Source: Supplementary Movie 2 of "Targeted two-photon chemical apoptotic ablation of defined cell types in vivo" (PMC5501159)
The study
The authors label nuclei in the cortex of living mice with the DNA-binding dye Hoechst 33342, bleach the dye in one chosen nucleus with a brief femtosecond-laser scan (a method they call 2Phatal), and follow the targeted cell and its surroundings.

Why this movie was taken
To compare the surroundings of a cell targeted by 2Phatal with those of a cell targeted by conventional two-photon thermal ablation. The mice are CX3CR1-GFP reporters, anaesthetised and imaged through a cranial window. Green: GFP in microglia. Magenta: nuclei, presumably the Hoechst dye (the colour is not stated). Arrow: targeted cell. The movie opens with a title card; its thermal ablation section has "before" (left) and "after" (right) panels. The 2Phatal section is probably laid out the same way, but this is not certain. For the related measurements, images were taken once per minute for 15 min before and 15 min after the laser; the movie's own timing is not confirmed. Scale bar 20 µm.

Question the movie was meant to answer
Do nearby microglia change after each kind of laser treatment, and if so, how, where and how soon?

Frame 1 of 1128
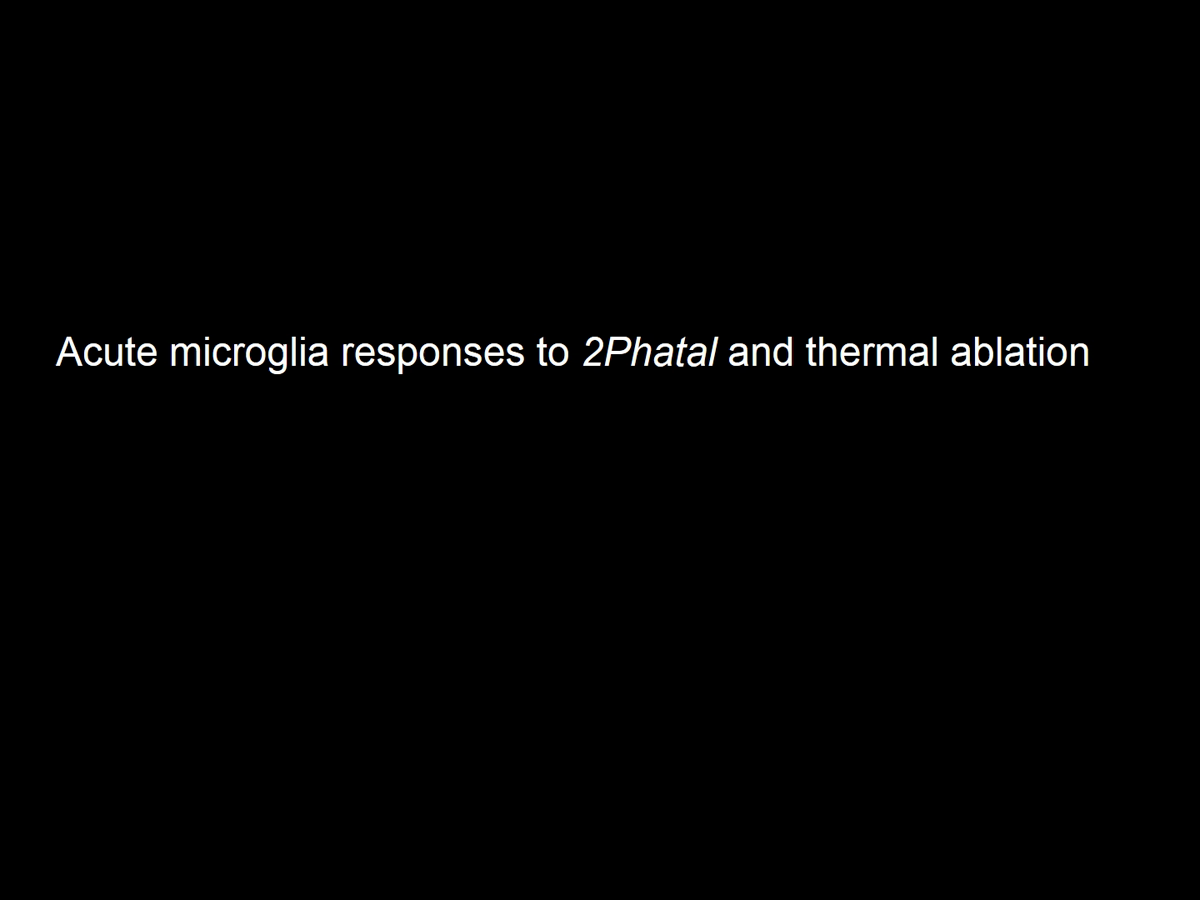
Microglia are the resident immune cells of the cortex, and this experiment uses them as sensors of injury. Each has a fairly stationary soma and fine branched processes that, in healthy brain, constantly extend and retract to sample nearby neurons, glia and vessels. In CX3CR1-GFP mice, GFP fills the microglia, so their processes can be followed in the living animal, while Hoechst bound to DNA should mark the nuclei of all cell types around them.

From other work, a ruptured cell leaks ATP; microglia detect it and its breakdown product ADP, notably through P2Y12 receptors, and within minutes steer their processes toward the source, often walling it off while their somata stay put. Thermal ablation is expected to release such signals. Bleaching Hoechst in one nucleus probably damages DNA through reactive oxygen species while leaving the membrane intact at first, so it may give microglia little to detect early on. The comparison therefore asks whether they respond to the laser exposure itself or to spilled cell contents.

No tissue is visible yet: the title card names only acute microglial responses to the two treatments. The microglia's resting state, and any response, remain to be seen.

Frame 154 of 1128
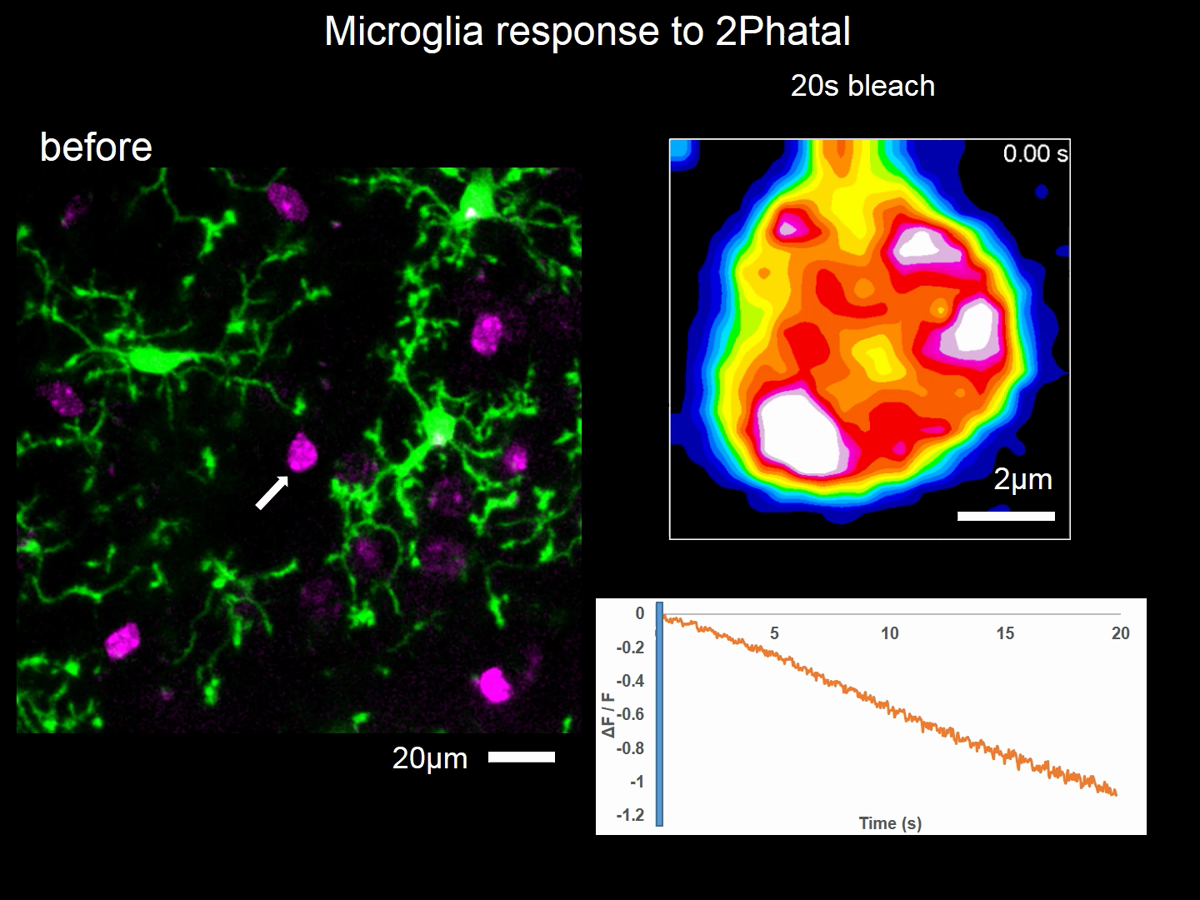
The microglia are in the ramified form typical of surveying, uninjured cortex: three compact somata carry long, finely branched processes that spread around neighbouring nuclei, with no convergence on the targeted one. That nucleus lies between two microglial arbors, and a branch of each already comes within about 4–5 µm of its edge, so both cells could quickly reach a leak there. (I scale this from the nucleus, about 7 µm wide by its own 2 µm bar; the 20 µm bar would make it about 10 µm and seems to overstate distances 1.4-fold.) This single view cannot show how their processes move.

Within the target, Hoechst is concentrated in a few intense patches. These are probably chromocentres, the clusters of AT-rich satellite DNA that Hoechst strongly labels in mouse nuclei. The nucleus is still unbleached, at 0.00 s, but the plotted trace already gives the whole 20 s course: a steady, nearly linear fall of about 0.5 by 9 s and about 1 by the end (presumably background-corrected). Such gradual loss fits progressive photochemical destruction of the dye, probably with oxidative DNA damage, rather than sudden rupture, though it does not itself report membrane integrity.

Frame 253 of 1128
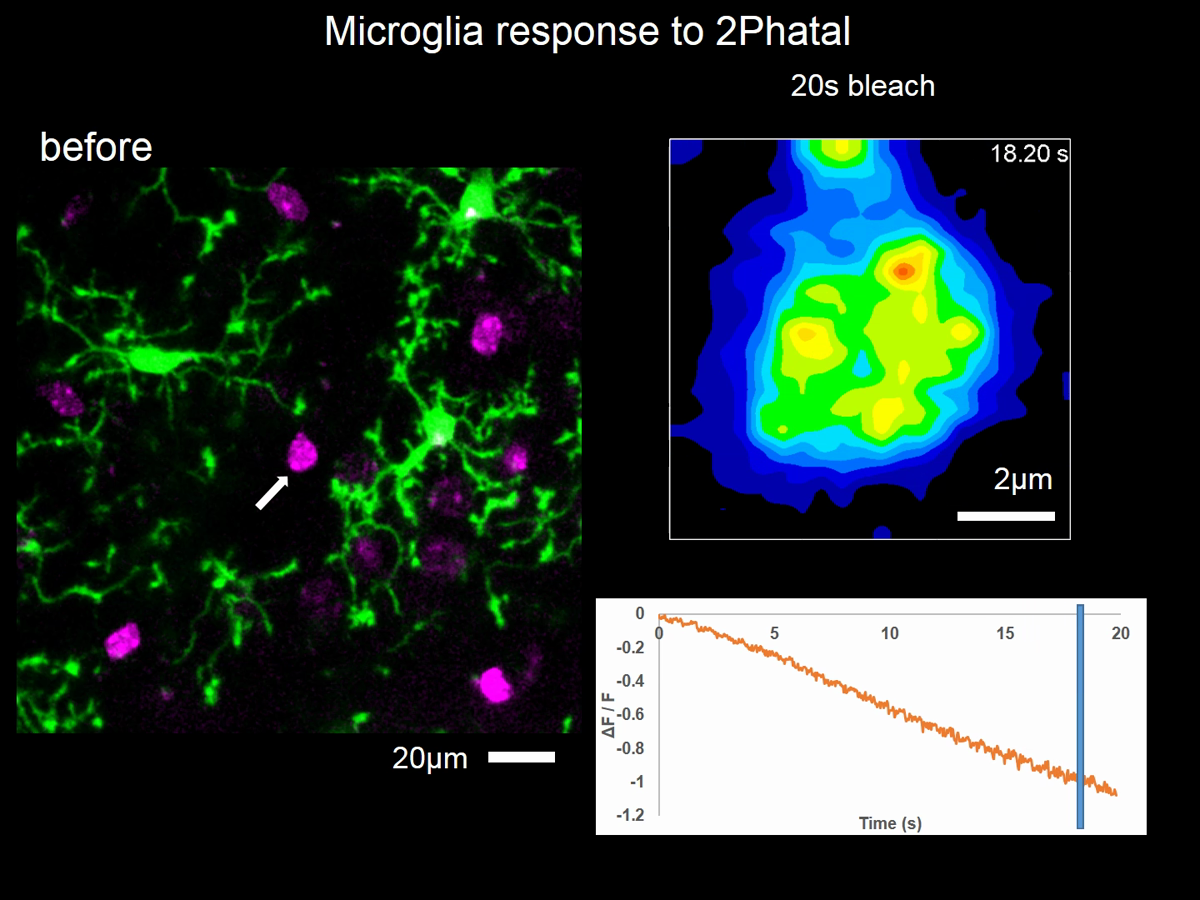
The scan is destroying Hoechst where it sits on the DNA, and the targeted nucleus keeps its overall form throughout. The putative chromocentres fade in place over about 18 s: they are still distinct at 5 s and only weak local peaks by the end. The loss runs through the whole nucleus, with the centre keeping somewhat more signal than the upper and lower edges. No sudden flash, hole or burst interrupts the decline, which argues against the explosive boiling or plasma damage expected of thermal ablation. The bright core appears to shrink mainly because its edges fade below each intensity level; the faint outer boundary loses only about a tenth of its area, so this is not evidence of nuclear condensation.

Excited dye is probably generating reactive oxygen species beside the DNA, a lesion from which death would be expected to follow over hours. Hoechst signal clearly remains, at about 40% of its starting display level, when the trace reads near −1, so that value cannot mean complete dye loss.

The microglia are still shown in the static pre-laser view, so their response remains untested.

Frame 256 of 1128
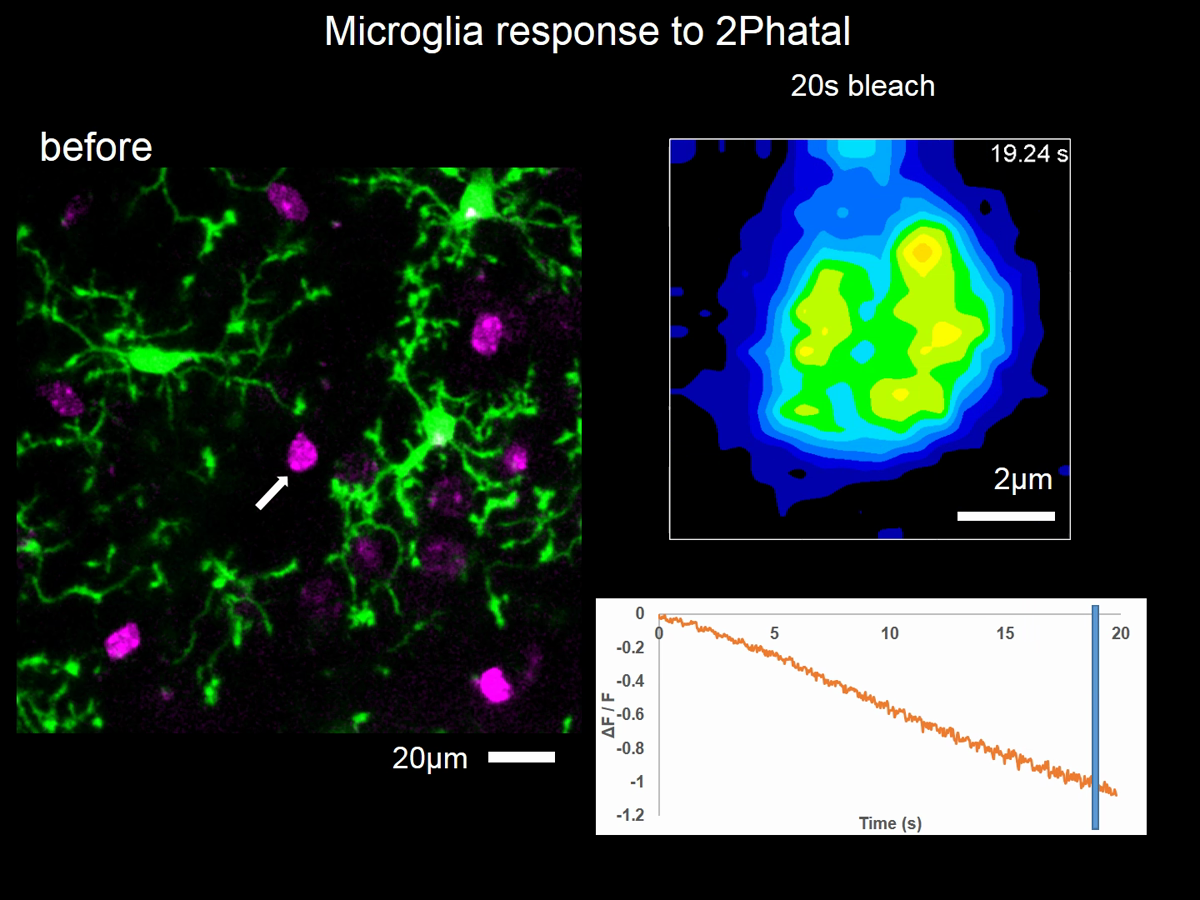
Hoechst in the targeted nucleus is still being photobleached in the last second of the dose, and the nucleus stays intact in outline. The strongest putative chromocentre loses its peak and the trace keeps falling without a plateau, so the laser has not run out of dye to destroy. Photochemical damage, if it occurs as suspected, is probably still accumulating.

The smaller changes are not good evidence of chromatin rearrangement. The pattern flickers and shifts by a few tenths of a micrometre, probably from tissue motion, and a shift of that kind could also carry the spot at the edge of the view partly out of the field or focus. Nothing bursts or abruptly disperses, so there is still no sign of rupture, although Hoechst cannot show whether the plasma membrane leaks.

The surrounding microglia remain in the same "before" image, which says nothing about their response during the scan.

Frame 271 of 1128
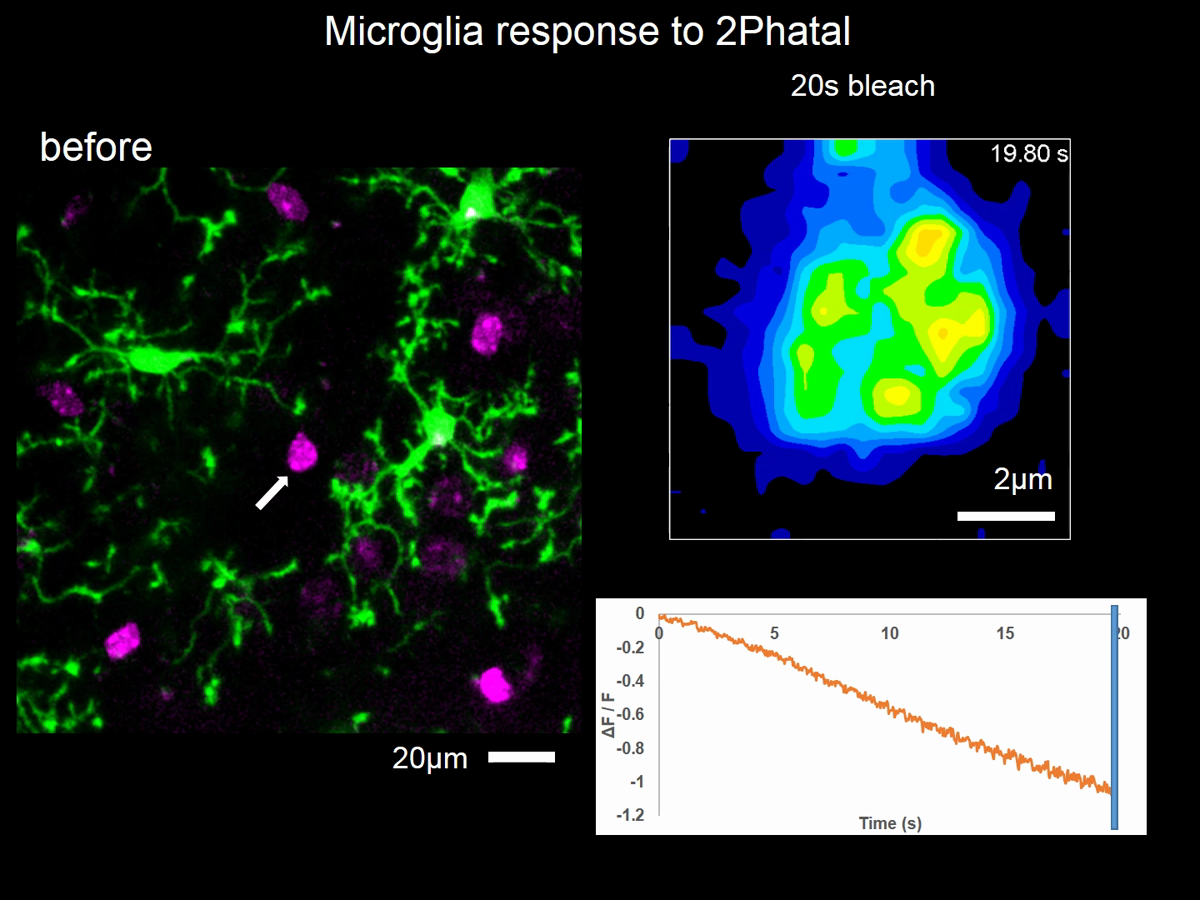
The targeted nucleus reaches the end of the 20 s dose with its outline intact and Hoechst still held in discrete patches on the DNA. In the last recorded scan, at 19.80 s, the putative chromocentres keep roughly their places and the trace ends near −1.05 without levelling off, so the exposure stops before the dye is exhausted. Some patches cover slightly more area than half a second earlier, and the spot at the edge of the view has returned, which supports tissue motion and noise over chromatin rearrangement. The strongest patch has not regained its earlier peak, however, so that loss fits continued bleaching.

The nucleus is then held on that final scan, so nothing is yet shown after the laser. Any oxidative DNA lesion is presumably in place, but its consequences should unfold over hours, and membrane integrity is unreported. The microglia are still in their pre-laser view.

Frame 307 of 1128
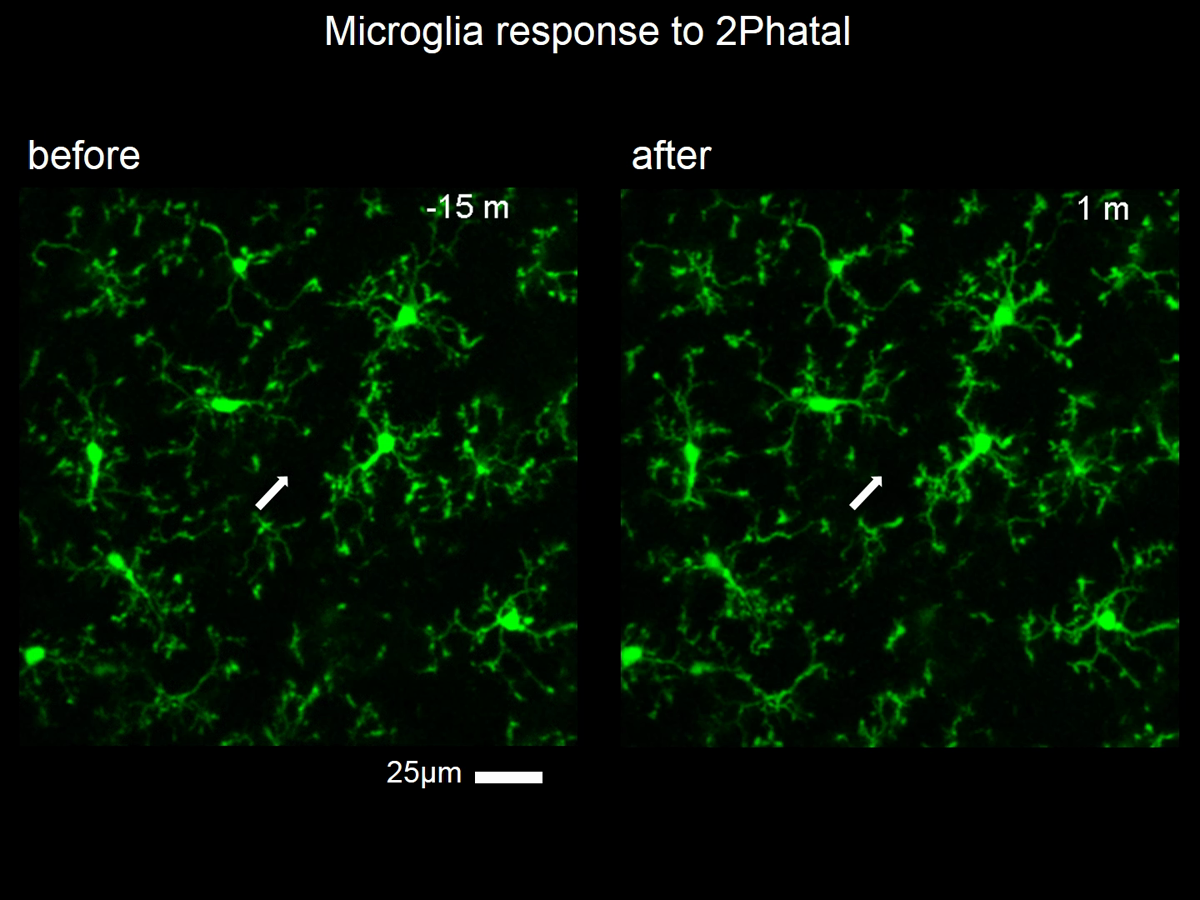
One minute after the dose, the microglia are still in their surveying form. The wider view shows separate, ramified arbors spread through the cortex, and the same somata occupy the same places at −15 min and +1 min. Their main branches match, and processes are not converging on the target at the arrow from several sides.

The clearest local difference is in the right-hand neighbour: the leading tips of its target-facing tuft stand about 6 µm from the centre of the target, compared with about 8 µm at −15 min. A process below the target differs too. These two views are 16 minutes apart, so ordinary surveillance could account for both.

So there is no sign yet of a strong ATP-type signal, though one minute is early. In other work on single-cell laser damage in mouse cortex, processes advanced at roughly 1.6–2.6 µm/min (PMC6513965), so even attracted tips would have moved only a few micrometres.

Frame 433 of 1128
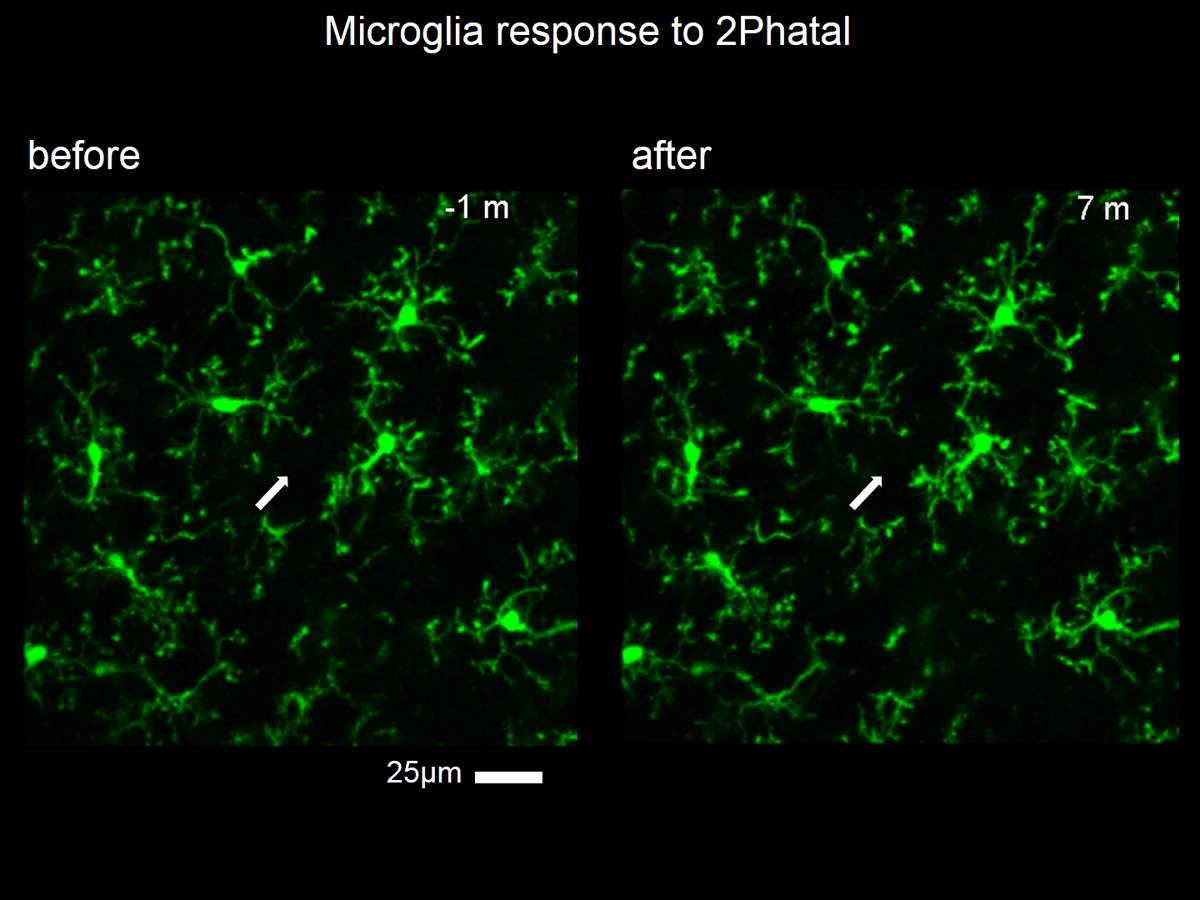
The microglia keep surveying after 2Phatal, with no multi-sided call from the targeted cell. The pre-laser run supplies the control I lacked: over 14 minutes, fine tips grow, thicken and withdraw across the field while somata and main branches stay put. The right-hand neighbour's facing tuft itself came to about 7 µm from the target's centre by −11 min and had drawn back to about 11 µm by −1 min.

At +1 min that tuft stands at about 6 µm, so its one clear approach, some 5 µm, fell in the short gap spanning the laser. It slightly exceeds the earlier wandering, and the GFP view also became a little brighter across that gap, which may exaggerate it. From +1 to +7 min the tips gain less than 1 µm, and other processes near the target do not join them. At the 1.6–2.6 µm/min reported for injury responses, attracted tips should have reached the nuclear edge by now. The target is therefore probably not releasing enough ATP or ADP to sustain P2Y12-guided convergence, consistent with an intact membrane. A brief early pull on this one arbor remains possible.

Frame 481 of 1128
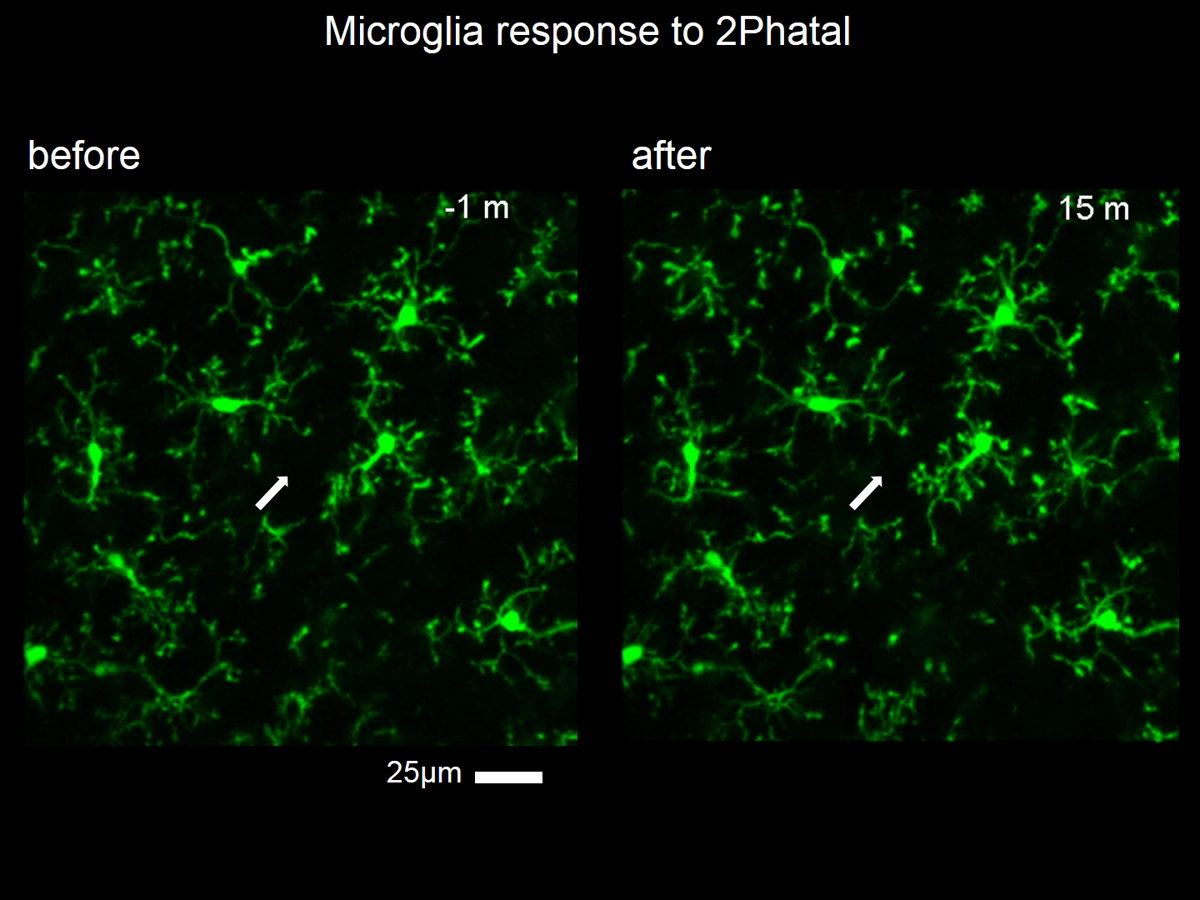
The microglia are still surveying 15 min after 2Phatal, and none has built a ring of processes around the target. Fine tips keep branching and withdrawing across the field, for example on the distant cell to the left, whose lower branches spread sideways, while somata and main arbors stay put.

The neighbour to the right is the most informative cell. Its target-facing tuft remodels and becomes modestly denser within 5–15 µm of the target's centre, but its leading tips advance less than 1 µm after 7 min, to about 5.5 µm. Attraction at 1.6–2.6 µm/min over these 8 min would have taken them 13–21 µm, more than enough to reach the cell. The early approach therefore did not become sustained chemotaxis, though a slight bias in this one arbor cannot be excluded.

Laser exposure and dye bleaching at this dose thus do not by themselves trigger obvious convergence. Probably the target's membrane still holds its ATP in; later death and clearance lie beyond this window.

